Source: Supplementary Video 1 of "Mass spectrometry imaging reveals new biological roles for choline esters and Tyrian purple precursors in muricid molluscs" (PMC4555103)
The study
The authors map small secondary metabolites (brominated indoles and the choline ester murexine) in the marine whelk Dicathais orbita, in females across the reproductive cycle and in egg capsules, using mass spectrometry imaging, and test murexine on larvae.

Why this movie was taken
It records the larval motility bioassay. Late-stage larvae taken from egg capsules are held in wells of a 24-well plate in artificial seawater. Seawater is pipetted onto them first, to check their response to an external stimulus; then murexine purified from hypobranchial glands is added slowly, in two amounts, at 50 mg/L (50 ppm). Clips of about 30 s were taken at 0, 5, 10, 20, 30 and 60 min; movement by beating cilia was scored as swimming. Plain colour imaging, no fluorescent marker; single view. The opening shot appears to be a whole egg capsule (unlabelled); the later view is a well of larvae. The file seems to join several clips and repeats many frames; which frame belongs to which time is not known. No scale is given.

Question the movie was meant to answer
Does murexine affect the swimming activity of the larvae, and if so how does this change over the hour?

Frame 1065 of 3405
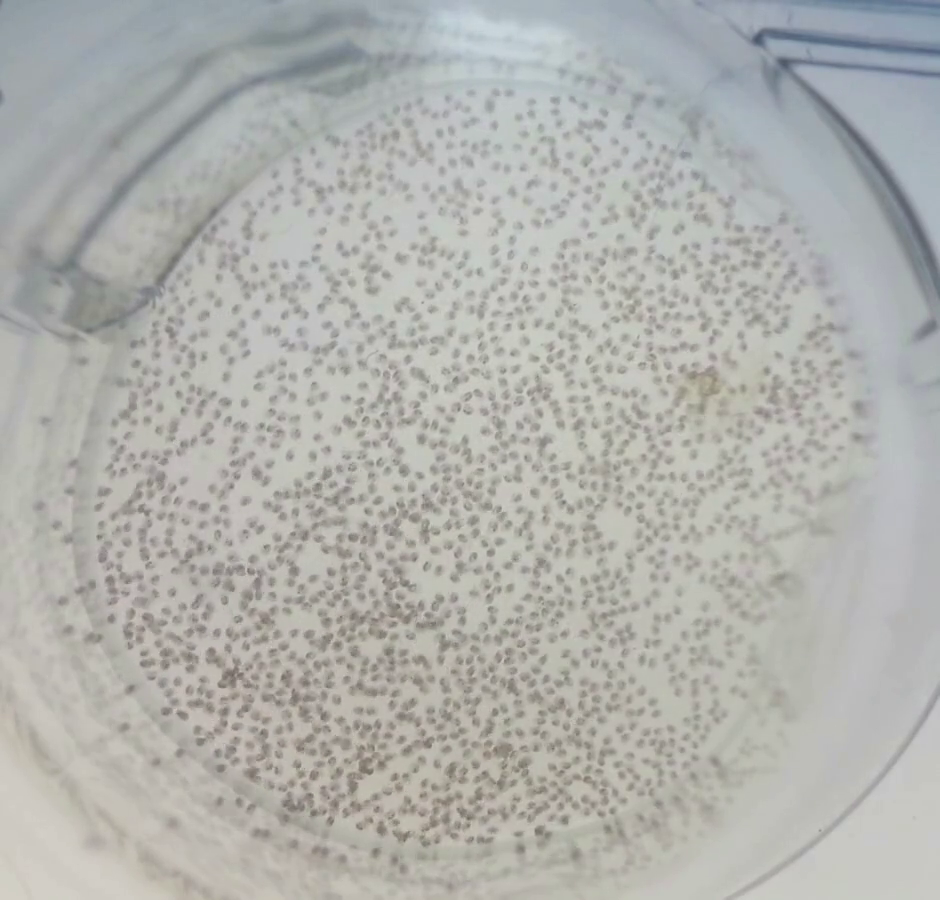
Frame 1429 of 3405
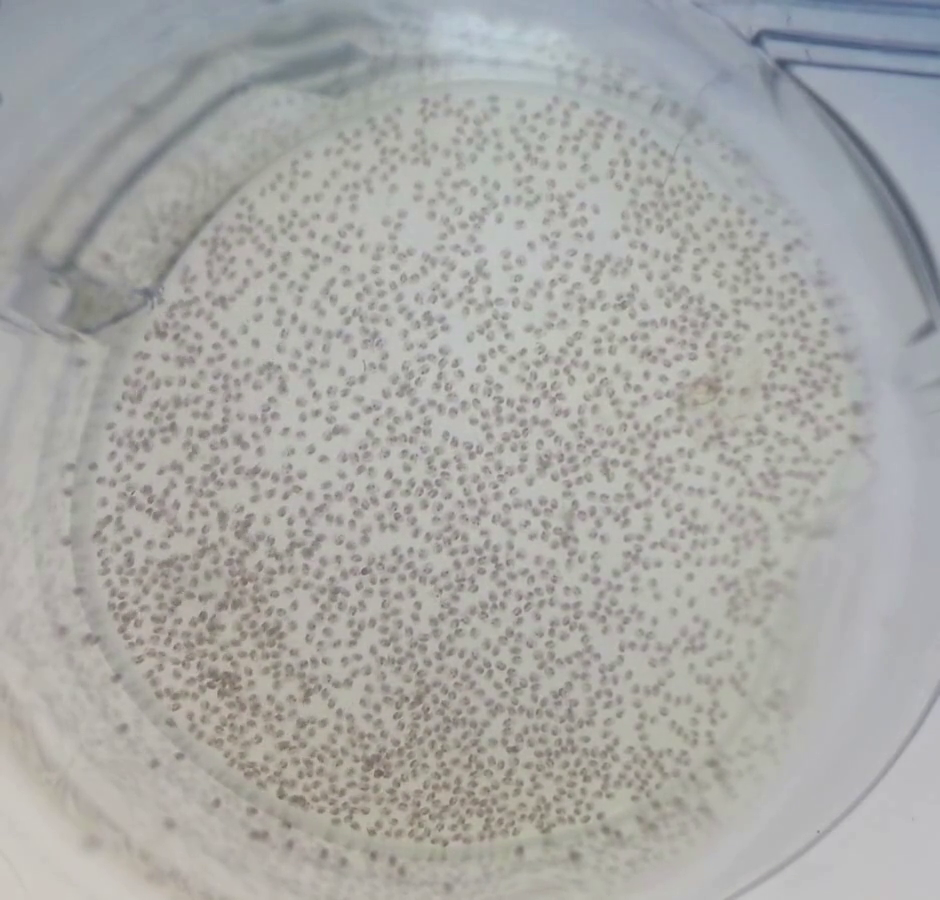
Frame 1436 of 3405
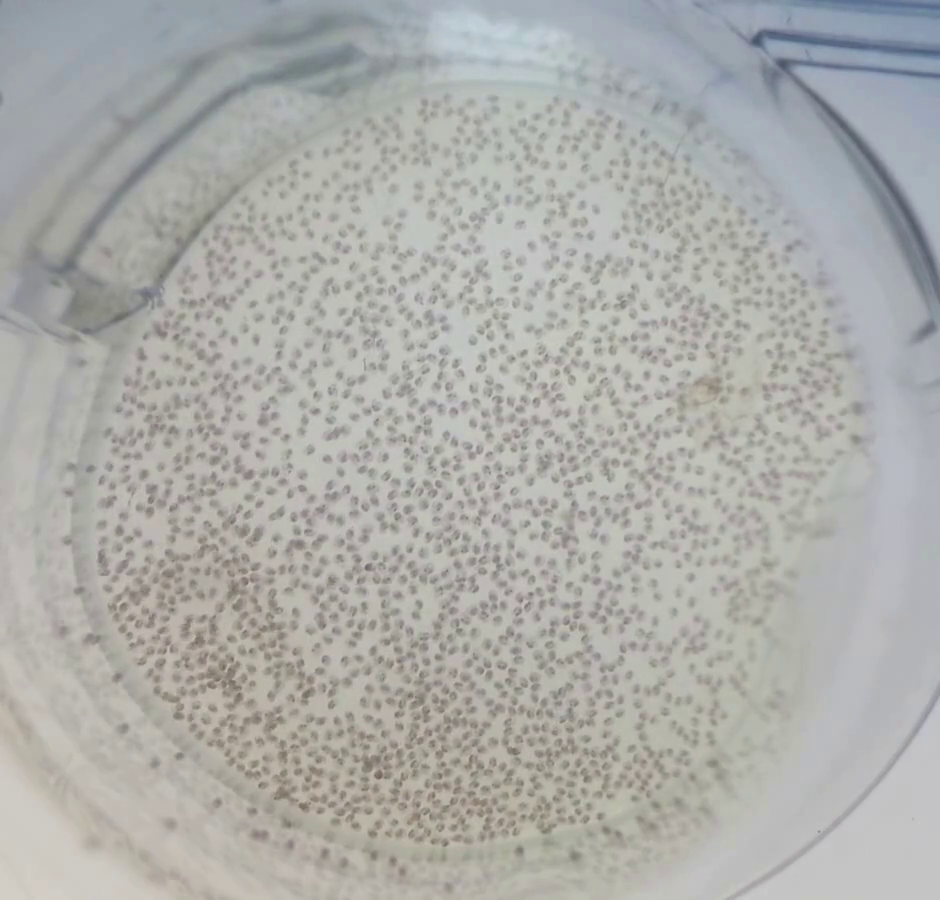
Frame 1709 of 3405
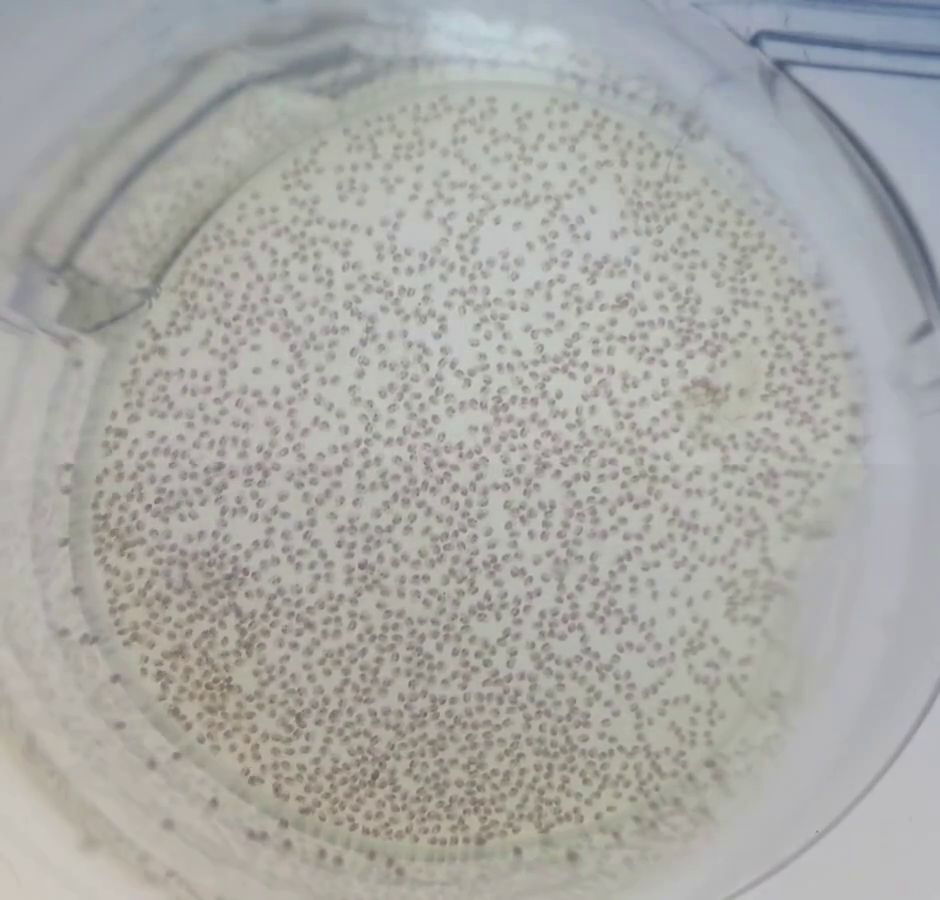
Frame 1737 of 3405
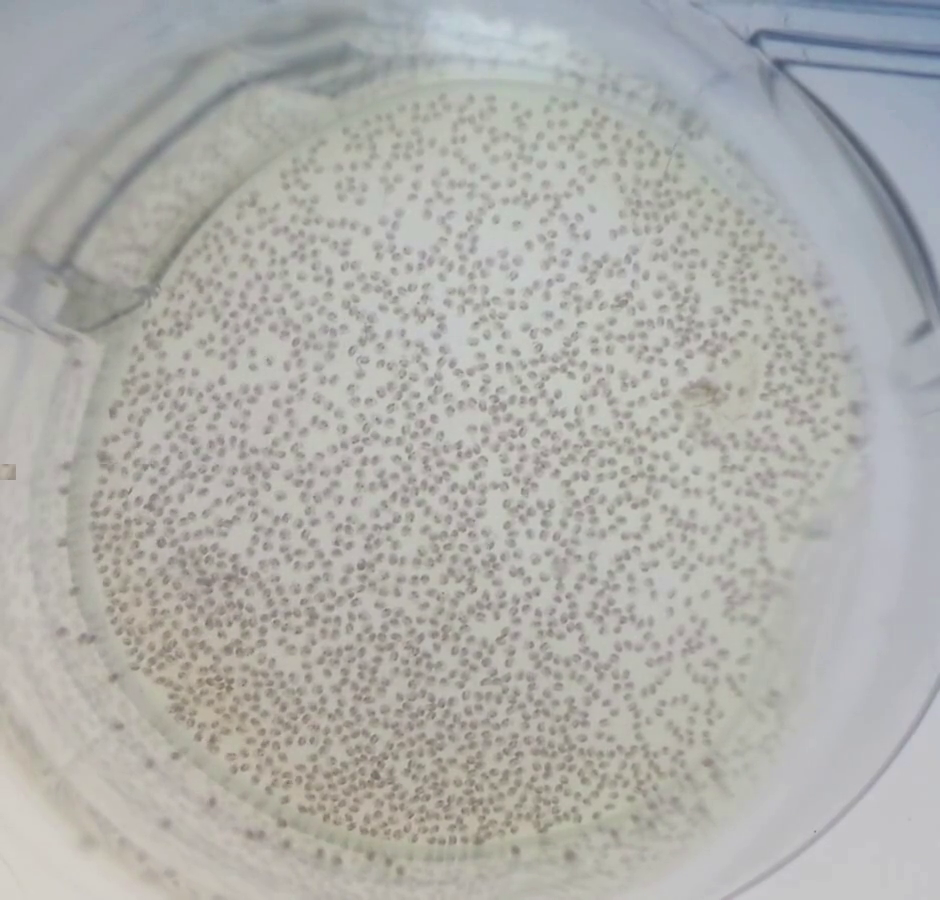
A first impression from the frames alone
Quieted larvae stand apart with regular spacing, while untreated and recovered larvae touch in chains and clumps. During suppression bodies are separate, with roughly uniform gaps and few contacts. Before dosing (211-487) and at 60 min (3214-3403) many touch in short chains and clusters. Animals that simply sank and stopped should lie at random, with many chance contacts. Regular spacing suggests each larva keeps neighbours away, perhaps with a transparent, relaxed and extended velum, or with short-range flow from cilia still beating while it sits on the bottom. This challenges the notes' picture of a withdrawn velum and stopped cilia, and would fit muscle relaxation with ciliary beat preserved. The contrast is judged by eye.

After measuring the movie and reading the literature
Quiet larvae spaced only by their own bodies
In one filmed well, whelk larvae quieted by murexine look evenly spaced, but their spacing is close to what solid bodies of their size give when they lie at random in one layer, and larvae swimming again at 60 minutes are about as separate.

The question was whether larvae quieted by murexine hold neighbours away, which would hint at a spread velum or cilia still beating. Velum, cilia and flow cannot be tested here: a larva is about 9 px wide. Only one well is shown, so replication cannot be tested either.

The quiet state is real. Larvae move about 5 px per six frames before dosing, 0.2-0.4 px once quiet through 10 min, 0.8 px at 30 min and 3 px at 60 min. The stated range starts too early: many larvae still swim at frames 1069-1129.

The visual contrast is half right. At equal crowding (coverage 0.26-0.32), touching falls from 0.71 before dosing to 0.44-0.60 in 5 of 5 quiet windows tested, and spacing is less variable. Larvae at 60 min are not clumped: they touch as rarely as quiet ones at coverage 0.20-0.26 (0.43 against 0.34-0.54) and slightly more at 0.26-0.32 (0.64).

Solid animals in one layer cannot be scattered like points, so I compared them with discs of body size placed at random without overlap, drawn with real larval images and re-detected. The nearest-neighbour index lies between discs of 1.0 and 1.1 body diameters in 5 of 6 quiet windows, and just below 1.0 at 30 min. Discs dropped one by one, nearest to settling, come within 0.031 in all six. Discs 20% wider than the body are excluded. The recovered clip has the same exclusion, about 1.08.

One measure goes against this. Quiet larvae touch less than body-sized discs in 6 of 6 windows (0.59-0.63 against 0.70-0.76). Re-drawing discs at the observed positions removes part of the gap in 4 of 6 windows, but 0.01-0.11 remains. The deficit depends on the threshold used for contact, and recovered swimmers show the same residue, so a body edge wider than I measured is likelier than repulsion. A rim or weak flow adding up to a tenth of a body width is not excluded.

Before dosing, bodies blur and overlap. Overlap at different depths probably makes the apparent chains, but one view cannot show depth.

The paper reports motility only. Figure 6 counts motile larvae; Figure 5 and Supplementary Figure 7 show capsules and one undosed larva. Nearest known result: packing of hard discs. What is left is only that one well of quiet larvae roughly follows it. A review suggests acetylcholine may close molluscan cilia, so stopped cilia remain reasonable but untested. The spacing is ordinary and does not tell velum posture or ciliary beat.

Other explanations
1. Extended transparent velum or ciliary flow keeps neighbours away. For: touching below 1.0 D discs in 6 of 6 quiet windows; index slightly above 1.0 D discs in 5 of 6. Against: excess is only about 4-7% of body diameter, 0.98 D at 30 min, 1.2 D is excluded, the same residue occurs at 60 min, and the index does not climb while larvae lie still. Fig. 5b shows a late larva with a pale velum spread well beyond the shell; if held out flat at that size it should give spacing well above 1.2 D (inference; it could overlap or tilt). A narrow rim or very weak flow remains possible. About 9%.
2. Clumping in active larvae is adhesion or social contact. For: touching slightly above 1.0 D discs before dosing (0.65 vs 0.62) and in the wash (0.62 vs 0.57). Against: no contact peak in pair correlation, and at 60 min touching is below 1.0 D discs (0.45 vs 0.53). About 3%.
3. Pure image artefact (zoom, focus, compression). Magnification and sharpness differ by clip, but distances were scaled to body size and the contrast with pre-dose holds within the same view. Detection merges close pairs, which blunts contacts most in moving clips. About 3% as a complete account.

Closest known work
Nearest: PMC12135971 (opened, passages), Monte Carlo packing of hard discs in 2D with pair distributions at several area fractions. Same: random non-overlapping discs have structured spacing without repulsion beyond contact, and quiet larvae (coverage about 0.3-0.4) come close to this; differs: theory, no animals. What is left as new is only the measurement that this one well of quieted veligers follows it approximately.
PMC3867405 (opened, passages): Crepidula veligers change swimming speed through velum extension or orientation, not ciliary beat frequency. Makes the first reader's idea plausible; no drug, no spacing.
PMC7017327 (opened, passages): review; acetylcholine may induce ciliary closure in molluscs, and the veliger velum has cholinergic innervation. Favours stopped cilia; no murexine, no spacing.
PMC3705410 (opened, passages): murexine has neuromuscular blocking and nicotinic action; no larval spacing in passages read.
PMC4555103 (source, opened): same assay, motility only.

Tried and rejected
Fully random points as null: rendering lost about a third through merging (675 of 1029 detected), so body-sized discs were used. First multiprocessing script printed nothing, rerun as a check. Density bins in a check were mis-scaled; replaced by a check. Added on checking: sequential settling null, three contact thresholds, and re-rendering of observed positions. At the loosest threshold (0.35) contacts scarcely separate quiet larvae from 1.0 D discs (0.83-0.86 vs 0.85-0.90); at 0.65 the deficit is larger (0.31-0.36 vs 0.46-0.57), so the contact deficit depends on threshold. Re-rendering carries a bias because merged pairs are absent from the observed positions. Some discs could not be placed in the settling null, up to 24 at 1.0 D and 100 at 1.1 D at 30 min. Long-lag persistence was inconclusive: 58% of bodies re-found within 2 px from 2041 to 2341, only 13% from 2341 to 2461 across the clip cut. Ellipses were not run.

